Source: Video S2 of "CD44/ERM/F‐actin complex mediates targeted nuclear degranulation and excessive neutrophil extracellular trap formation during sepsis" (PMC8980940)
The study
The authors isolate neutrophils from human blood, stimulate them with PMA, a chemical commonly used to induce neutrophil extracellular traps (NETs, extracellular webs of DNA carrying granule proteins), and study how granule enzymes, the actin cytoskeleton and the nucleus take part in the response.

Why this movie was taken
It is one of three movies (S2 to S4, sharing one legend) following live PMA-stimulated neutrophils. Nuclei are labelled with DAPI (blue), F-actin is red and the cell membrane is green. The methods describe a Zeiss LSM 900 confocal microscope with a stage incubator at 37°C and 5% CO2, and 100 nM PMA for NET experiments; the dose is not repeated in the legend. Single merged view, several cells in the field. The legend says continuous filming for 90 min; it is unsure whether this applies to each movie or to all three together. Frame interval, time of PMA addition relative to the first frame, and scale are not given.

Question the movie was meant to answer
Do the nucleus, F-actin and cell membrane of neutrophils change over time after PMA, and if so how and when?

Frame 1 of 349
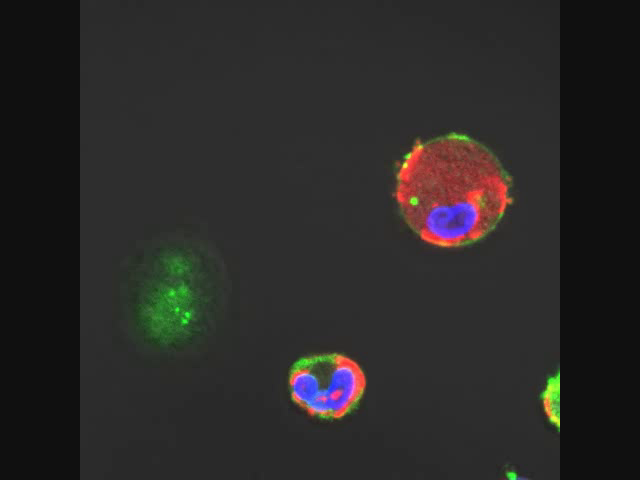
These are human blood neutrophils, short-lived phagocytes with a lobed nucleus of compact chromatin, granules packed with proteases, and a cortical F-actin network that supports the membrane and drives shape change. PMA mimics diacylglycerol and activates protein kinase C. In other work, this triggers an NADPH-oxidase burst, granule enzymes such as elastase reach the chromatin, actin disassembles, and the nucleus swells before DNA is released as a NET. The movie tests whether, and in what order, nucleus, F-actin and membrane change.

The cells already differ. The smaller complete cell looks closest to resting: its DAPI-labelled lobes are distinct and sharply bounded, and F-actin is concentrated at the cortex and around the nucleus. The larger cell is rounded and probably swollen, though it could be another leukocyte type. Its F-actin label forms separate cortical patches plus a diffuse cytoplasmic haze, suggesting a partly reorganised cortex, while its eccentric, indented nucleus remains compact and its membrane outline is largely continuous. A third cell shows only blurred membrane label with bright puncta; it may lie outside the focal plane or be damaged, so its missing nuclear signal is not evidence of NET release. No extracellular DNA is visible. As PMA timing is unknown, this may not be an unstimulated baseline.

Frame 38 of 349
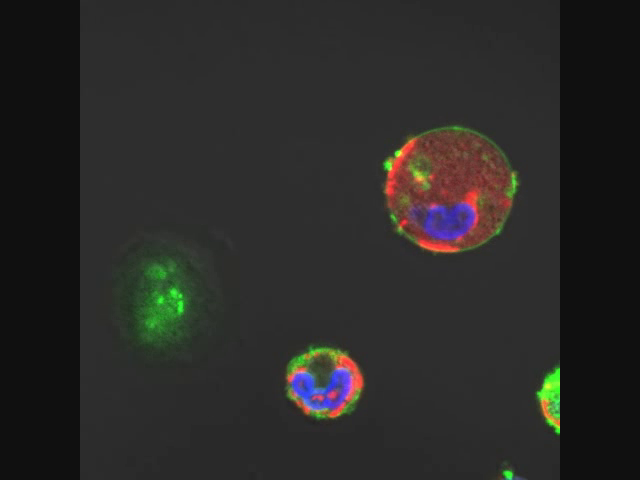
The larger cell is swelling while its actin cortex is dismantled unevenly. Its diameter grows steadily by roughly an eighth, whereas the smaller cell barely changes in width, so focus drift alone is an unlikely explanation. Cortical F-actin on the side facing away from the smaller cell shrinks from a thick patch to faint remnants, but strong segments persist on the opposite flank and beside the nucleus. The membrane there becomes thinner and smoother, suggesting that surface folds are being pulled flat. Probably water is entering and the weakened cortex resists less; which comes first is unclear.

Membrane-labelled vesicular material, partly overlapping F-actin, appears in the cytoplasm late in the interval, possibly internalised membrane or fusing compartments, or structures entering the optical section. The nucleus stays compact and indented; a dim DAPI-labelled lobe beside it may simply lie partly out of plane. The smaller cell keeps its distinct lobes and cortical F-actin. No DNA has escaped, so in the larger cell swelling and cortical loss precede any clear nuclear decondensation.

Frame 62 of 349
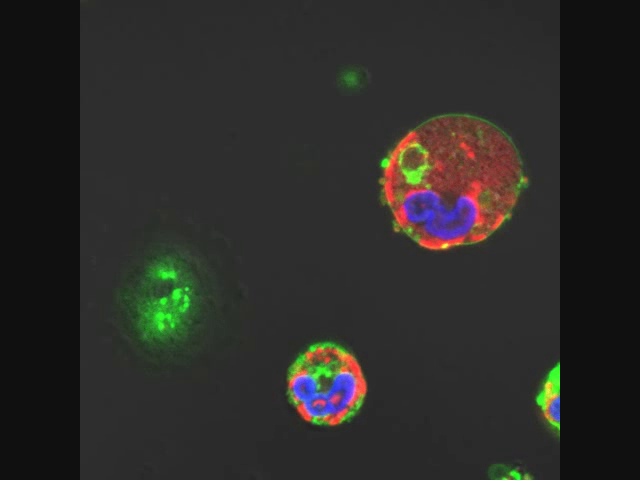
The larger cell keeps expanding where its cortex has been lost. Its thin, F-actin-poor membrane bulges away from the nucleus, while the actin-backed flank facing the smaller cell holds its contour, so the cell widens by about a tenth in that direction and its outline becomes less circular. This fits internal pressure stretching the least supported surface.

The membrane-labelled material resolves early into a ring with a dense mass on its nuclear side, then persists. The ring's interior has less F-actin label than the cytoplasm, suggesting a vacuole, perhaps formed from internalised membrane or fused compartments. Small F-actin clumps appear nearby, and label strengthens along part of the lower cortex.

The smaller cell now joins in: it lengthens by about a sixth, its pole opposite the nucleus rounding outward as F-actin clumps and membrane-labelled material appear in the cytoplasm there. This is probably local swelling too, slightly later than in its neighbour.

The dim lobe of the larger nucleus is now bright and joined to the rest, supporting a neutrophil identity. More of the edge cell also comes into view, so a focal shift probably contributes to these changes and partly to the size increases. Both complete nuclei remain lobed and sharply bounded, with no DNA released.

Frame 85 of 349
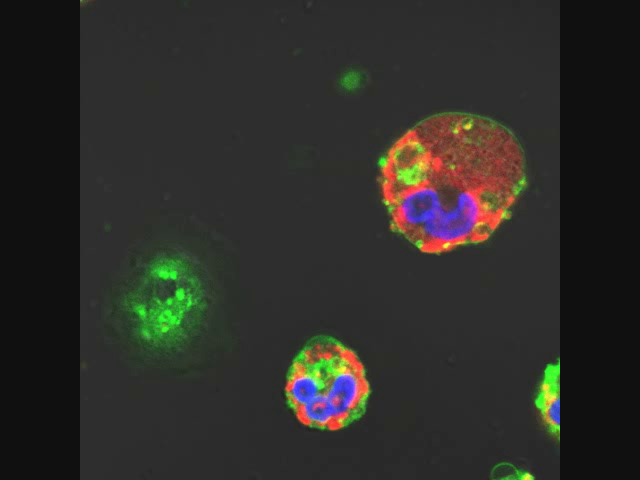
The smaller neutrophil now starts to bleb at the pole opposite its nucleus. A smooth membrane cap with little F-actin lifts off there and lengthens the cell gradually, while F-actin stays strong along the flanks and around the lobes. Internal pressure has probably pushed membrane out where the cortex is weak or detached. The cell resembles a smaller, later version of its neighbour, suggesting that neutrophils respond asynchronously.

The larger cell expands only slightly and becomes more polarised. F-actin label strengthens around the nucleus and vacuole, whose rim loses sharpness, while the bulging half keeps only diffuse label. Its lower flank becomes angular, as if a retained or contracting cortex holds it against the bulge. Small membrane-bound vesicles appear beside the nucleus and later near the thin membrane, possibly by membrane uptake, granule fusion or entry into the focal plane.

The larger cell's nuclear edge softens slightly, which could be early chromatin loosening or focus drift. Both nuclei remain lobed, without DNA release.

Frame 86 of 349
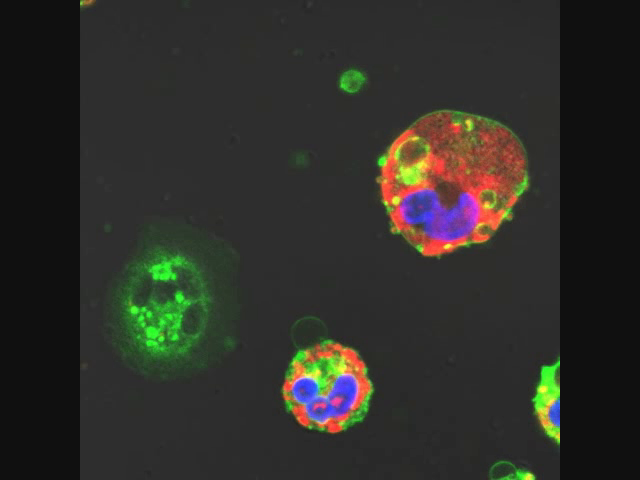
The smaller neutrophil's polar cap now appears as a discrete, thin-walled bleb on a rounder cell body. Its lumen is almost free of F-actin and cytoplasmic label, while F-actin patches line the cell beneath its base. Probably membrane has detached from the cortex and filled with fluid, with the cortex holding back most of the cell contents. However, several structures sharpen at once across the field, so a refocus or recording gap probably exaggerates the suddenness; bleb growth cannot be timed from this step.

The larger cell's vacuole rim and a vesicle beside its nucleus become crisp again, so the earlier blurring of that rim was probably focus drift rather than vacuole breakdown. The membrane-labelled cell without a visible nucleus now shows several dark compartments, bright vesicles and a broad, faint skirt. It may be a flattened, damaged cell with vacuoles or unlabelled nuclear spaces. Both complete nuclei remain lobed, with no DNA release.

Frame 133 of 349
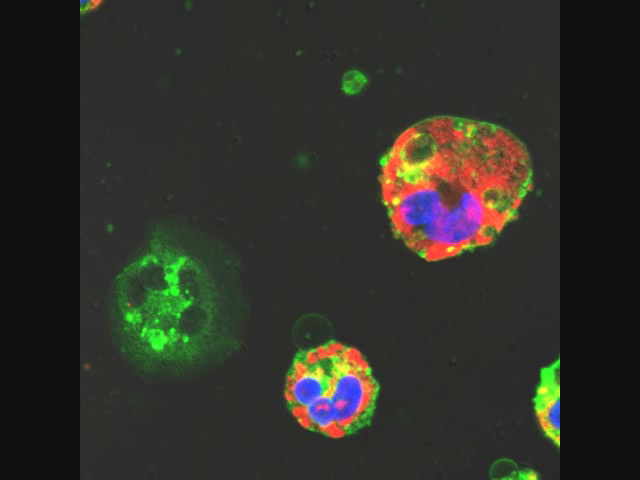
The chromatin of both complete neutrophils begins to reorganise. DAPI-labelled chromatin was packed against the nuclear edge around a paler centre; that rim now fades into the interior, and both nuclei enlarge by nearly a tenth in area while keeping their lobes and borders. Probably compact peripheral chromatin is loosening. The change proceeds gradually after the refocus, so focus alone is an unlikely cause.

The smaller neutrophil's bleb persists and widens by nearly a tenth, with no F-actin lining beneath its membrane. Blebs are thought to retract when an actin cortex reforms inside them and pulls the membrane back (PMC4632591); here, repair probably fails or fluid keeps entering. A membrane-labelled particle appears near the bleb's base, then changes position in the lumen, as expected for a vesicle or fragment drifting in fluid without an actin mesh. The cell body enlarges slightly and keeps its F-actin patches.

The larger cell's expansion slows nearly to a stop. F-actin label strengthens in its bulging cytoplasm and over one nuclear lobe, while vesicle rims blur; actin reorganisation or deeper probe entry is possible, but focus drift could contribute.

In the flattened cell, bright vesicles regroup between the dark compartments, so its contents can still move. No DNA is released.

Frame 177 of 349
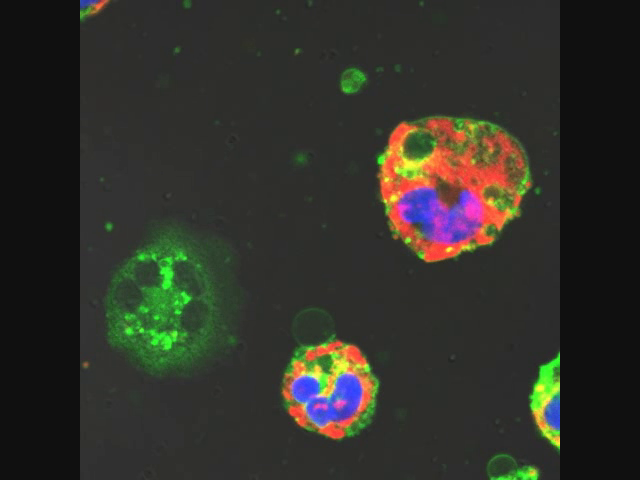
The larger neutrophil has stopped expanding, but its nucleus has not: nuclear area grows by almost a tenth while the cell gains about one percent. The DAPI-dense rim is now gone and label spreads almost evenly through the lobes, so compact peripheral chromatin has probably dispersed. The smaller cell follows, with its nucleus growing by a similar fraction and the rim fading. Both nuclei keep their lobes and borders.

Meanwhile, the larger cell reorganises its interior. In the bulging half, the fairly even F-actin haze gradually breaks into coarser clumps separated by F-actin-poor, membrane-labelled gaps. Probably the actin is collapsing into aggregates or being displaced by small vesicles. The vacuole widens and clears of F-actin label, while the outline beside it becomes a more angular, F-actin-rich shoulder, suggesting locally retained or contracting cortex; a small focal shift could add to both. F-actin signal over the nucleus probably comes from actin above or below it, although nuclear entry cannot be excluded.

The smaller neutrophil's bleb persists, still without an actin lining, so the cortex has not repaired it. Its drifting particle is no longer clear in the lumen at the end.

The flattened cell's dark compartments become more distinct and its vesicles disperse. No DNA lies outside: actin remodelling and chromatin loosening now overlap.

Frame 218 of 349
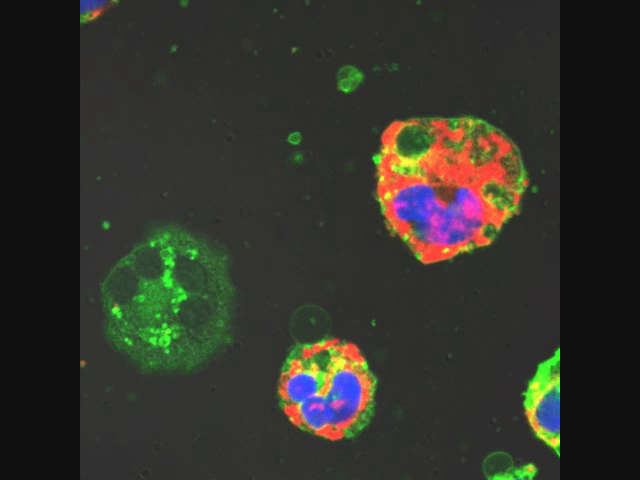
Nuclear swelling continues in both complete neutrophils while cell growth lags. Each nucleus gains a little over a tenth in area; the larger cell's body gains almost nothing and the smaller cell's only about half as much. The lobes and indentations remain and DAPI label stays even, so chromatin is probably expanding within its existing shape, taking space from the cytoplasm.

The larger cell holds its size and clumped F-actin, and its vacuole still widens slightly, so surface swelling and actin rearrangement have not progressed directly to rupture. Its outline flattens slightly between the angular shoulder and the bulge, probably reflecting uneven cortical support or tension. F-actin overlap with the nucleus becomes more mottled at the end, but structures elsewhere sharpen at the same moment, so a focus change is likely to contribute.

In the smaller neutrophil, the bleb persists and still lacks an F-actin lining, while a membrane-labelled particle repeatedly changes position inside it. The particle's earlier disappearance was therefore probably movement out of the optical section, and the lumen remains fluid and apparently sealed to material of that size.

In the flattened cell, the broad skirt becomes better defined and the vesicles shift modestly, through slow spreading, focus change or both. No extracellular DNA appears.

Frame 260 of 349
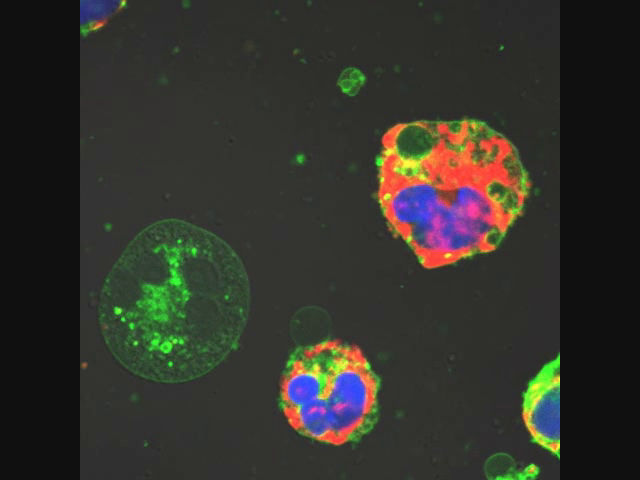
The flattened cell without a DAPI-labelled nucleus is rounding up and probably swelling. Its fuzzy, ruffled skirt first gives way to a thin, continuous margin, then the remaining undulations smooth out as the cell widens by roughly a tenth. Its neighbours show no comparable surface change, so focus drift alone is unlikely. Probably fluid entry or lost cortical anchorage draws out membrane folds, with no F-actin label at the edge to resist. This revises my reading of slow spreading, and the continuous margin argues against gross rupture.

Inside it, vesicles gather into an irregular central mass. The rounded dark compartments fade in contrast but remain separate, two on either side of that mass. They resemble unlabelled nuclear lobes, although vacuoles are possible.

In both DAPI-labelled neutrophils the nucleus swells faster than before, by nearly a fifth in area against about a twentieth for the cell body. The DAPI label dims as it spreads, while its summed signal in the section does not fall, so the chromatin is being diluted through a larger nucleus rather than lost. The lobes stay recognisable. The larger cell's F-actin remains clumped around its vesicles, and the smaller one keeps its unlined bleb. No extracellular DNA appears.

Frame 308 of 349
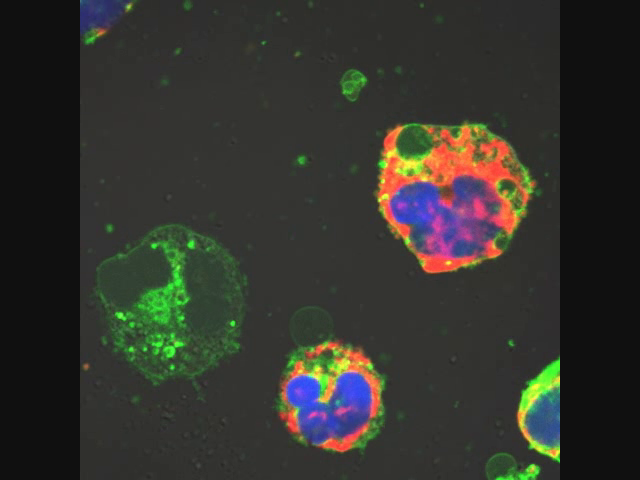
The cell without a DAPI-labelled nucleus probably fails mechanically after continued swelling. Its smooth margin first widens by nearly another tenth, while the dark compartments enlarge and close up in pairs, squeezing out the cytoplasm between them. Neighbouring nuclear lobes swelling and coming together would look like this, although vacuoles remain possible. Between one recorded image and the next, late in the interval, the cell then narrows, leaving a ragged edge with a trailing strand, and one paired compartment bulges against the membrane. Grains collect outside its lower side from just before the collapse, consistent with leaking contents. Without clear DAPI signal, this apparent surface rupture cannot be called NET release.

The larger neutrophil's nucleus keeps accelerating, gaining about a third in area while the cell gains about a twentieth. Its indentation narrows, and its DAPI label dims while staying smooth, most in the part beneath the strongest F-actin overlap. The smaller neutrophil's nucleus grows by about a fifth, more than its cell body. Both dim without losing summed signal, which fits chromatin loosening that began before this interval rather than DNA loss. F-actin overlap with the larger nucleus breaks into streaks. The bleb persists unlined, and no DAPI-labelled DNA escapes.

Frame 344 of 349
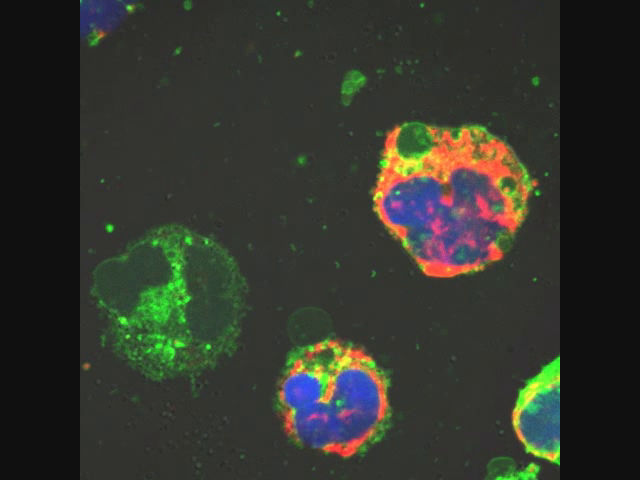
Chromatin swelling continues in both complete neutrophils. The larger cell's nucleus widens by about a tenth or more in each direction and presses closer to the cortex while its cell body barely grows, so chromatin is taking over the cytoplasm. Its DAPI label becomes dimmer and smooth; the mottling over it belongs to the overlapping F-actin and membrane labels. The smaller cell's nucleus expands by roughly a quarter in area, its cell body by about a tenth. The vacuole and bleb hardly change size, which weakens focus drift as the sole explanation. Both nuclei keep their indentations and edges, so decondensation remains enclosed.

Small membrane-labelled spots appear over both nuclei, and haze over the edge cell's nucleus. They may be vesicles above or folded into the nucleus, or dye reaching internal membranes; late blurring elsewhere makes focus a contributor.

In the cell without a clearly labelled nucleus, the remaining smooth margin breaks into grains, and one dark compartment bulges outward beside a notch, supporting surface-membrane failure while that compartment stays bounded. A barely detectable DAPI signal rises over that compartment but not over the cytoplasm. Probably dye is starting to reach chromatin, making nuclear lobes a better reading than vacuoles. No DAPI-labelled DNA escapes.

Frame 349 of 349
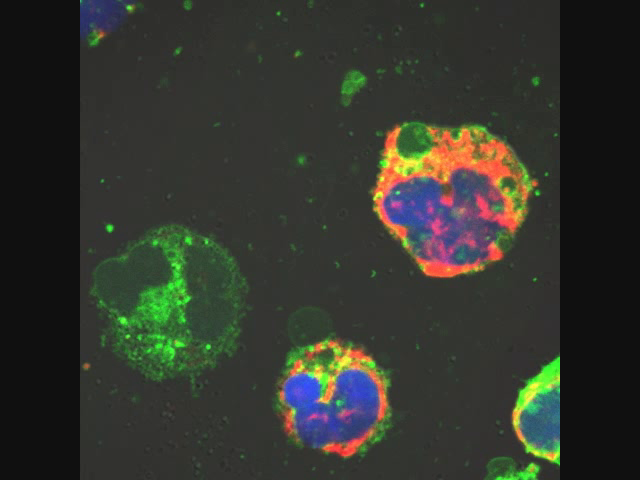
Nothing can have changed biologically here: these last frames repeat a single recorded image, so they are not evidence that the cells have stalled. The larger cell shows its smooth, dimmed, still-indented nucleus pressed toward the cortex, its vacuole and its clumped F-actin; the smaller cell its bounded, enlarged lobes and unlined bleb; and the third cell its grainy, broken margin around intact dark compartments.

The recording therefore ends with both complete cells at an intermediate stage: the F-actin cortex reorganised, the surface swollen or blebbed, and the chromatin dispersed from its dense rim and greatly expanded, but still enclosed. In other PMA-stimulated neutrophils, chromatin expands inside the cell, keeping its shape at first, until it reaches the surface membrane, which later bursts (PMC6138659). These nuclei resemble that expansion phase. The movie supports surface and actin changes starting before nuclear swelling, then overlapping with it, but does not show NET release. With no unstimulated cells in this field, a contribution from labelling or illumination stress remains possible.

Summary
In neutrophils, cortical F-actin supports the membrane, and compact chromatin fills a lobed nucleus. In other work, PMA activates protein kinase C and oxidants, and granule enzymes then help dismantle both. Here the larger cell swelled as its cortex thinned on one side (frames 1–85), formed a persistent vacuole, then nearly stopped expanding while its F-actin became coarse clumps (by 177). The smaller cell extended an actin-free bleb (85–86) that never regained a cortex, and its body widened by nearly half overall. After the early loss, total F-actin label about doubled in both cells (38–218), by new assembly, probe entry or both.

Chromatin changed in two steps. Its dense peripheral rim dispersed (86–177), then nuclear swelling accelerated (218–349). From 85 to 349 nuclear area rose about threefold in the larger cell and 2.5-fold in the smaller, as DAPI became dimmer but smooth. A third cell without clear DAPI label swelled (260), then its margin failed (by 302). No DAPI-labelled DNA escaped.

Each image is held for about six frames, giving about 58 images. Movies S3 and S4 continue this same field, so the 90 min probably covers all three: about 31 s per image, with frames 85, 177 and 260 near 7, 15 and 22 min.

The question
Partly. All three structures change. Swelling and one-sided cortical F-actin loss come first in the larger cell (1–38), while nuclear area hardly changes; blebbing follows in the smaller one (85–86). F-actin is redistributed, clumped and more strongly labelled rather than lost. Chromatin rim loss and slow nuclear growth are clear from 86 onward and overlap with actin remodelling; swelling dominates at 260–349. Refocusing confounds nuclear changes at 38–86. NET release is not shown here, but in S3 and S4 the nuclei go on to fill the cells and DAPI label spreads past their margins. The time of PMA addition and the scale are unknown. The study's unstimulated cell (Movie S6) keeps its F-actin rim and separate lobes, yet its lobes also enlarge during imaging, so labelling or light stress may add to nuclear growth.

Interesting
1. The larger cell's nucleus roughly doubles in area while the cell gains about 14% (177–349), so cytoplasm is compressed, displaced or lost from this section. This fits chromatin-driven swelling, as proposed for PMA-stimulated neutrophils (PMC6138659). Moderately confident; test with z-stacks of nuclear and cell volume, matched unstimulated controls, and elastase or PAD4 inhibitors.

2. The smaller neutrophil and the cell at the lower edge both keep actin-free blebs for hundreds of frames, probably over 20 min. Failed cortical reassembly could mark injury or commitment to NET formation. Confident about persistence, not cause; test with F-actin and ezrin reporters and a membrane-impermeant dye.

3. The third cell's dark compartments close up in pairs (272–296) just before its surface fails (296–302), and then stay bounded. DAPI label is barely detectable in them at the end and grows in S3 and S4, so they are probably nuclear lobes that dye reached late. The surface membrane can therefore fail while nuclear contents stay contained. Fairly confident about lobes, less about the envelope; test with a permeant DNA dye and a lamin B marker.

